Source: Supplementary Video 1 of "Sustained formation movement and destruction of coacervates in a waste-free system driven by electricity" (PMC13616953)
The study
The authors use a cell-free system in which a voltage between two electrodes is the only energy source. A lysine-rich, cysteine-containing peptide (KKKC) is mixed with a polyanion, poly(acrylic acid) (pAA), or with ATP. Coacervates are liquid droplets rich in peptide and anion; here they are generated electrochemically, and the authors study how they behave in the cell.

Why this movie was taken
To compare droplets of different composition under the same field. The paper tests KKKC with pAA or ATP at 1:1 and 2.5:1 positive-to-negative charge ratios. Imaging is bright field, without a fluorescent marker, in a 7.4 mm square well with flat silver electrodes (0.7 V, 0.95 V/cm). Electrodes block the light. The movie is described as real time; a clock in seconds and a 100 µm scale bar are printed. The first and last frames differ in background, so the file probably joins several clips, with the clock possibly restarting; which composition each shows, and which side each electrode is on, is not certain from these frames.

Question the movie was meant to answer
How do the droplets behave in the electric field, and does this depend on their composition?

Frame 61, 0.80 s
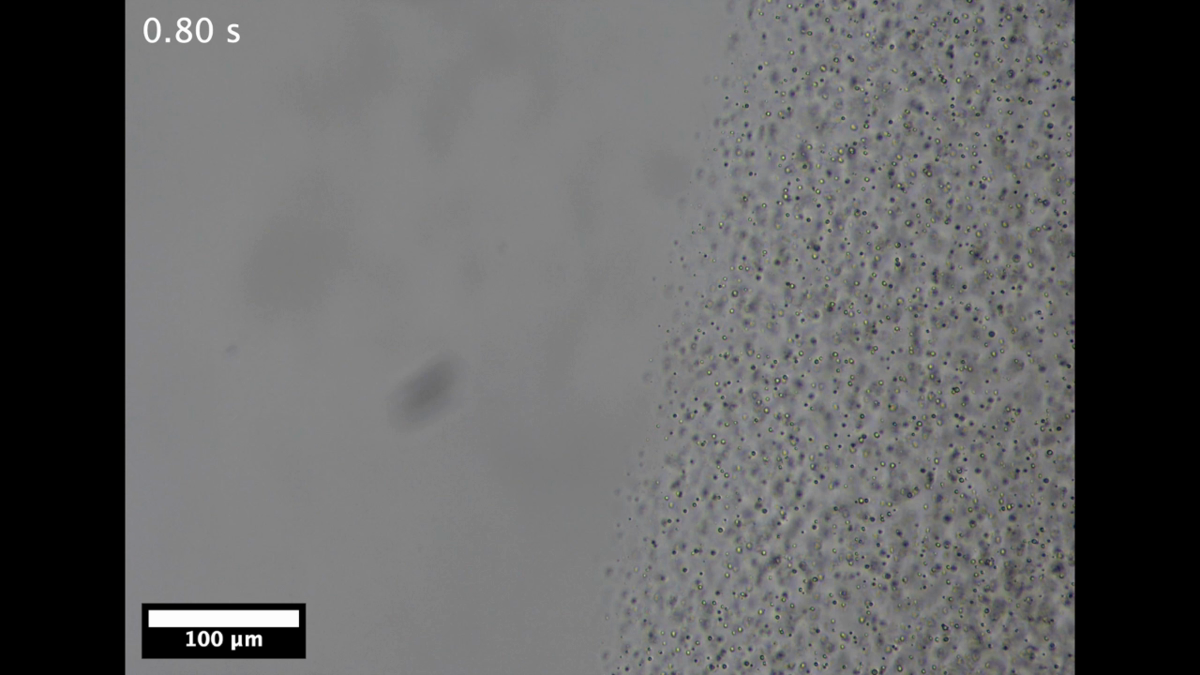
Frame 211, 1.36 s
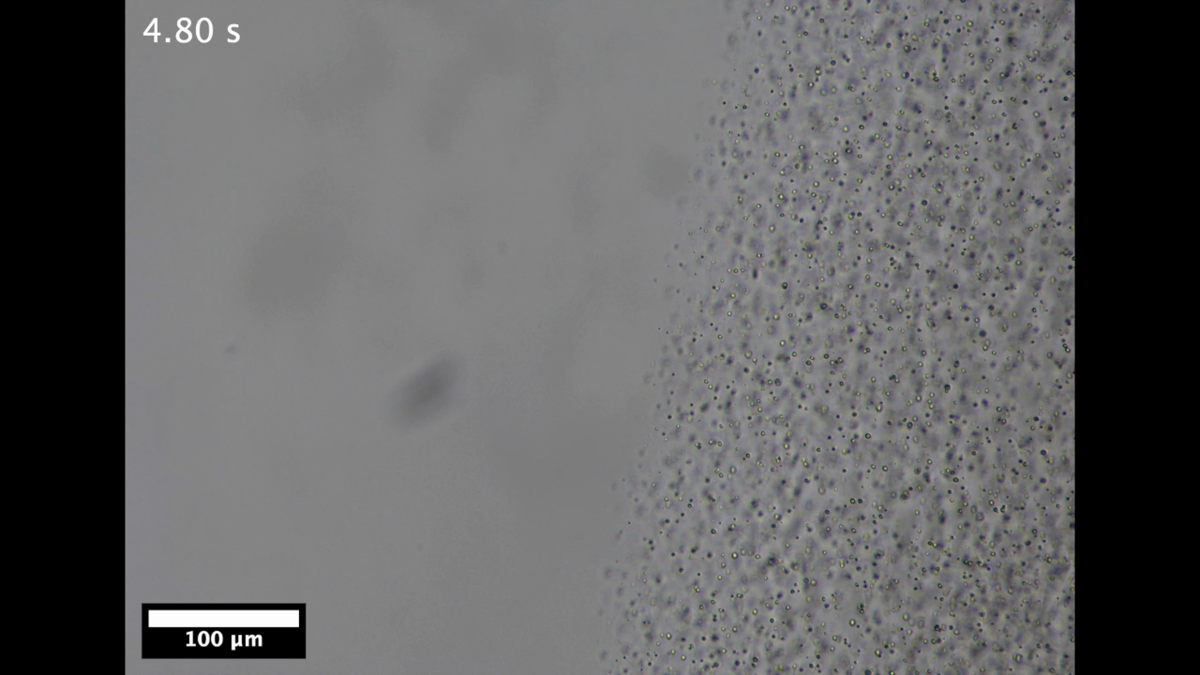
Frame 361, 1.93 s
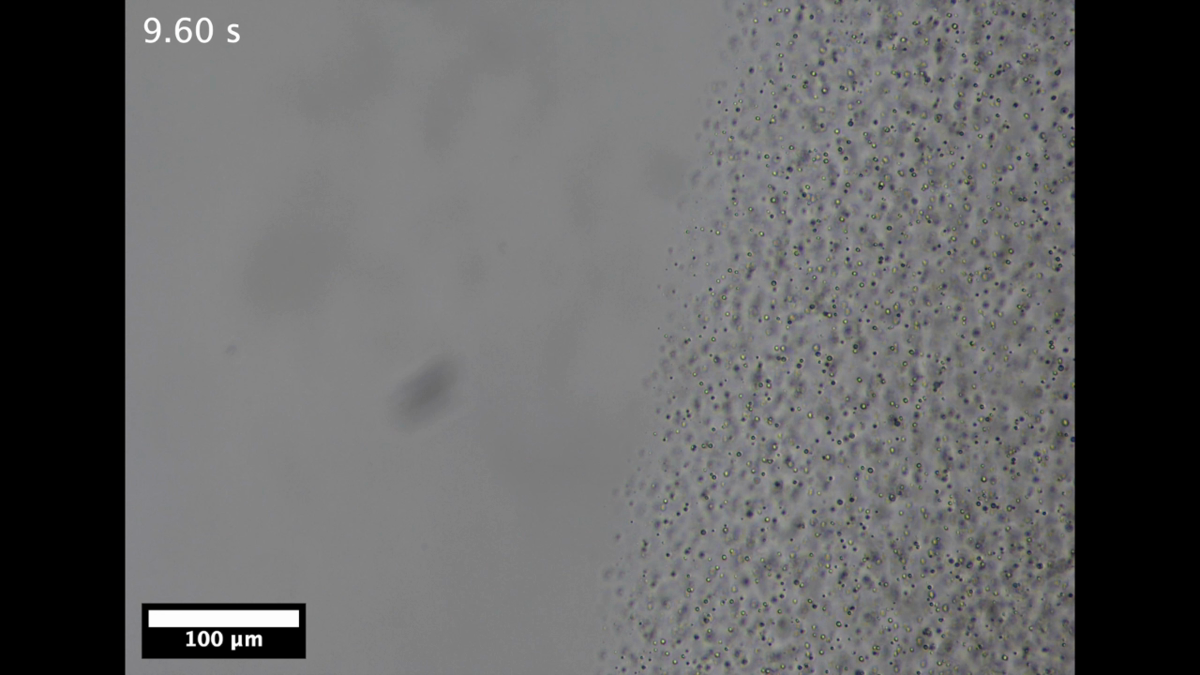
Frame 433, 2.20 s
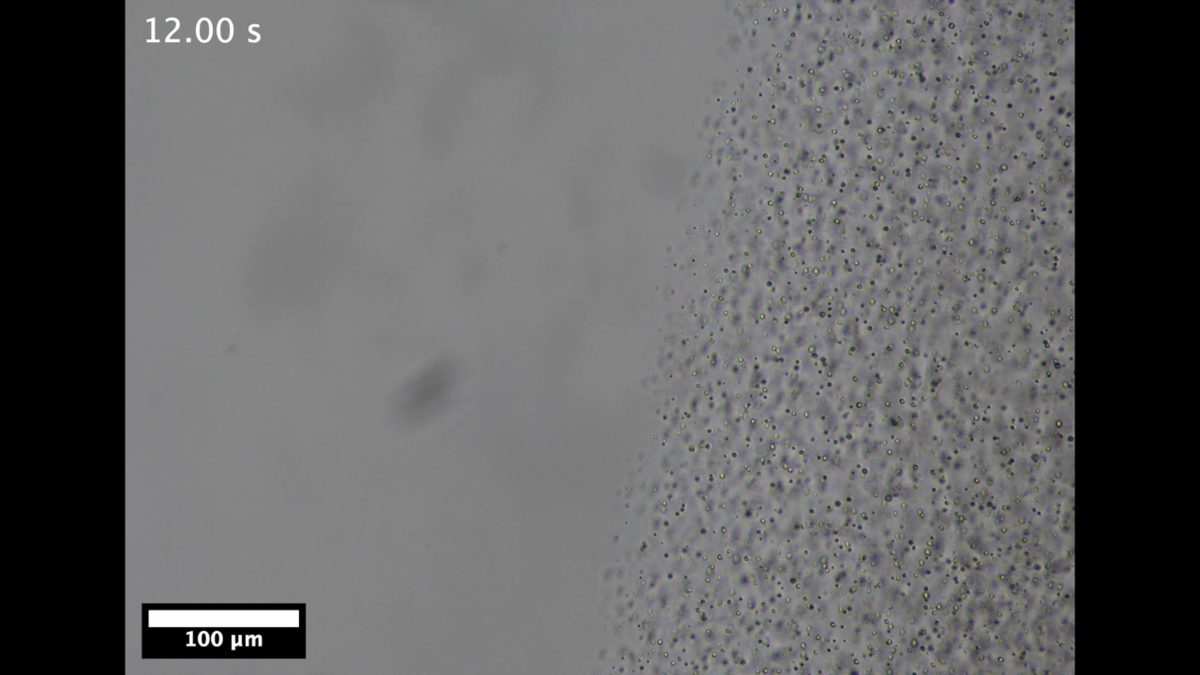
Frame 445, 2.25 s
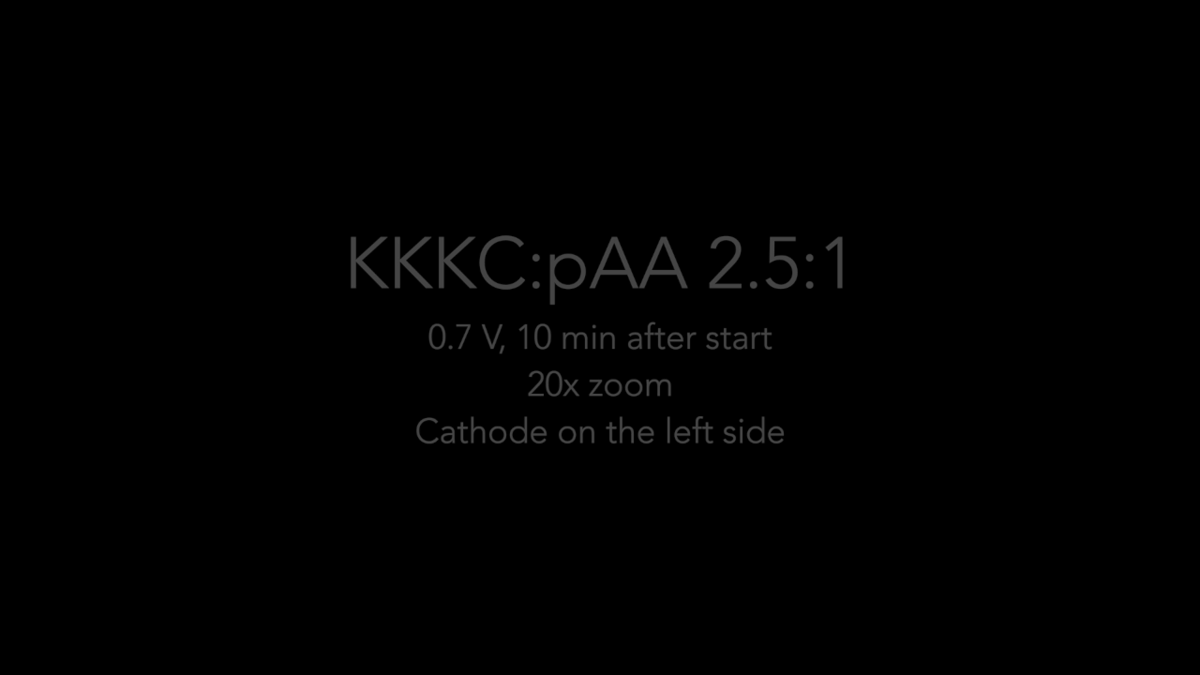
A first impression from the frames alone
A nearly stationary front with pale rim droplets may be a steady dissolution boundary. Seen: droplets arrive at about 1 µm/s and slow over the last 55 µm or so. The front hardly moves, and rim droplets look paler and less sharp than those deeper in. The rim of the advancing ATP 2.5:1 front looks crisper. Inference: convergence of about 1% per second is invisible in 12 s, but if it has lasted minutes the rim should be much denser unless material leaves. Loss of contrast at the same place allows droplets to be dissolving or swelling as they meet reduced peptide, different pH or more salt. That would make a dissipative steady state with supply from the anode and loss at the front. Pale droplets may equally be out of the focal plane because liquid turns there.

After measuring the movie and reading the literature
Droplets slow and fade at a near-still front
In one 11-second clip, peptide droplets driven by a weak voltage slow fourfold toward the edge of their cloud and look fainter there without visibly piling up; whether they dissolve or drift out of focus cannot be settled from this movie.

The test that would decide this finding, droplet diameter and depth over time, cannot be run on this movie, and the nearest substitute came out against shrinkage: of 60 fading rim droplets, 38 become wider and 22 do not, much as deep in the cloud. What follows is one clip of 15 independent images.

In the first clip of Supplementary Video 1 (KKKC:pAA 1:1, 35 min after the voltage was applied), a dense cloud of droplets meets clear liquid on the cathode side. The first reader saw a front that hardly moves, droplets slowing toward it, and a pale rim. All three are real. There is no drift or lighting change. The front creeps at no more than 0.25 µm/s. Droplets travel at 1.07 µm/s deep in the cloud and 0.25 µm/s at the rim, slowing over about 130 µm rather than 55. Spot contrast falls about tenfold. The rim of the ATP 2.5:1 cloud, advancing at 5.3 µm/s, is crisper.

Does material leave at the front? Two findings suggest it. Slowing with almost no sideways spreading should enrich the rim if it has lasted minutes, yet contrast variance, which doubles when density is doubled digitally, falls toward the edge. And at fine scale 60 of 85 followed rim droplets fade, against 173 of 368 equally faint deep ones (p=0.0005).

Several findings speak against it. At coarse scale, rim fading (35 of 52) does not exceed the matched control (p=0.27). Half of the rim spots could not be followed. Some crisp rim droplets keep their contrast and others change focus. Signal near the front still rises, by about half of what no loss would give, within large local noise. The authors themselves stop tracking at 10 s because droplets leave focus. I put dissolution at 42%, and depth exit or a slanted edge at 38%.

The source paper reports a constant ~1 µm/s for these droplets, destruction only near the cathode, and a fixed front only for ATP 1:1. Its Fig. 3 could not be opened. The nearest known case is condensates that swim into a pH front and dissolve (PMC11082165); there they speed up, here they slow. What is left as new is the slowing profile and the pale rim without pile-up; their cause is untested. No other movie opened shows such a front in this composition. Labelled peptide with fast z-stacks over tens of minutes would decide it.

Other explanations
1. Depth exit, vertical circulation or a slanted front: ~38%. For: Methods say droplets could typically not be followed beyond 10 s 'due to the droplet moving out of focus'; 38 of 60 rim faders widen; focus changes in the montage; the paper mentions convective flows and sinking droplets. Against: fine-scale fading is stronger at the rim than in equally faint deep spots, though focus loss should act everywhere; <=2.2% of tracks in any bin move back toward the anode; coarse spots also become fewer and fainter at the rim. A return layer outside the depth of field is not excluded.
2. Transient: the front slowed only recently (lower local field, loss of droplet charge) and pile-up is just starting. ~12%. For: rising variance and stronger-spot counts. Against: does not explain a pale rim.
3. Birth order: first-formed droplets were smaller and slower. ~5%. Against: faster droplets behind should overtake them.
4. Image artefact (drift, repeats, lighting, crowding, track survival). ~3% for the slowing and paleness, which are well above it; more for the fading rates, because neighbours overlap and half the rim tracks are lost.

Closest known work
Nearest: PMC11082165 (opened, passages): BSA condensates swim into an advancing pH front and dissolve. Same: droplets moving into liquid that may dissolve them. Different: there they accelerate and dissolution is seen; here motion is electrophoretic, droplets slow, the front is near-still, and dissolution is not seen directly. Left as new: the measured slowing profile and pale, non-accumulating rim. PMC13616953 (opened, source): formation at the anode, MV-mediated dissolution at the cathode, constant speed between. PMC11053090 (opened, passages): coacervate mobility rises linearly with radius, so shrinking droplets would slow; no front. Not opened, search hits only: PMC9372540, PMC4756681, PMC8179374, PMC11223496. No search hit described a near-stationary coacervate front fed by electrophoresis.

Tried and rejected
(a) Fine spot counts as a density test: saturate (doubling density adds only 11%). (b) Accumulation over 11 s: the better detectors and variance show about a third to a half of the rise expected without loss; deep-band variance drifts by -1.2 to +0.75 %/s, so not decisive. (c) ATP 2.5:1 as a fading control: about a third of spots or fewer survive tracking and they fade at most depths. (d) Threshold-linked tracks gave weaker fading (0-10 µm -2.1+-1.5 %/s; 20-60 µm about -0.5 to -1.0 %/s). (e) First ATP front profile locked onto the picture border, redone. (f) Coarse-scale fading: fails the contrast-matched control (p=0.27), and spots beyond 200 µm also fade (91 of 156). (g) Widths of fading droplets as a shrinkage test: came out against shrinkage. (h) Dark radius of long tracks: no shrinkage.

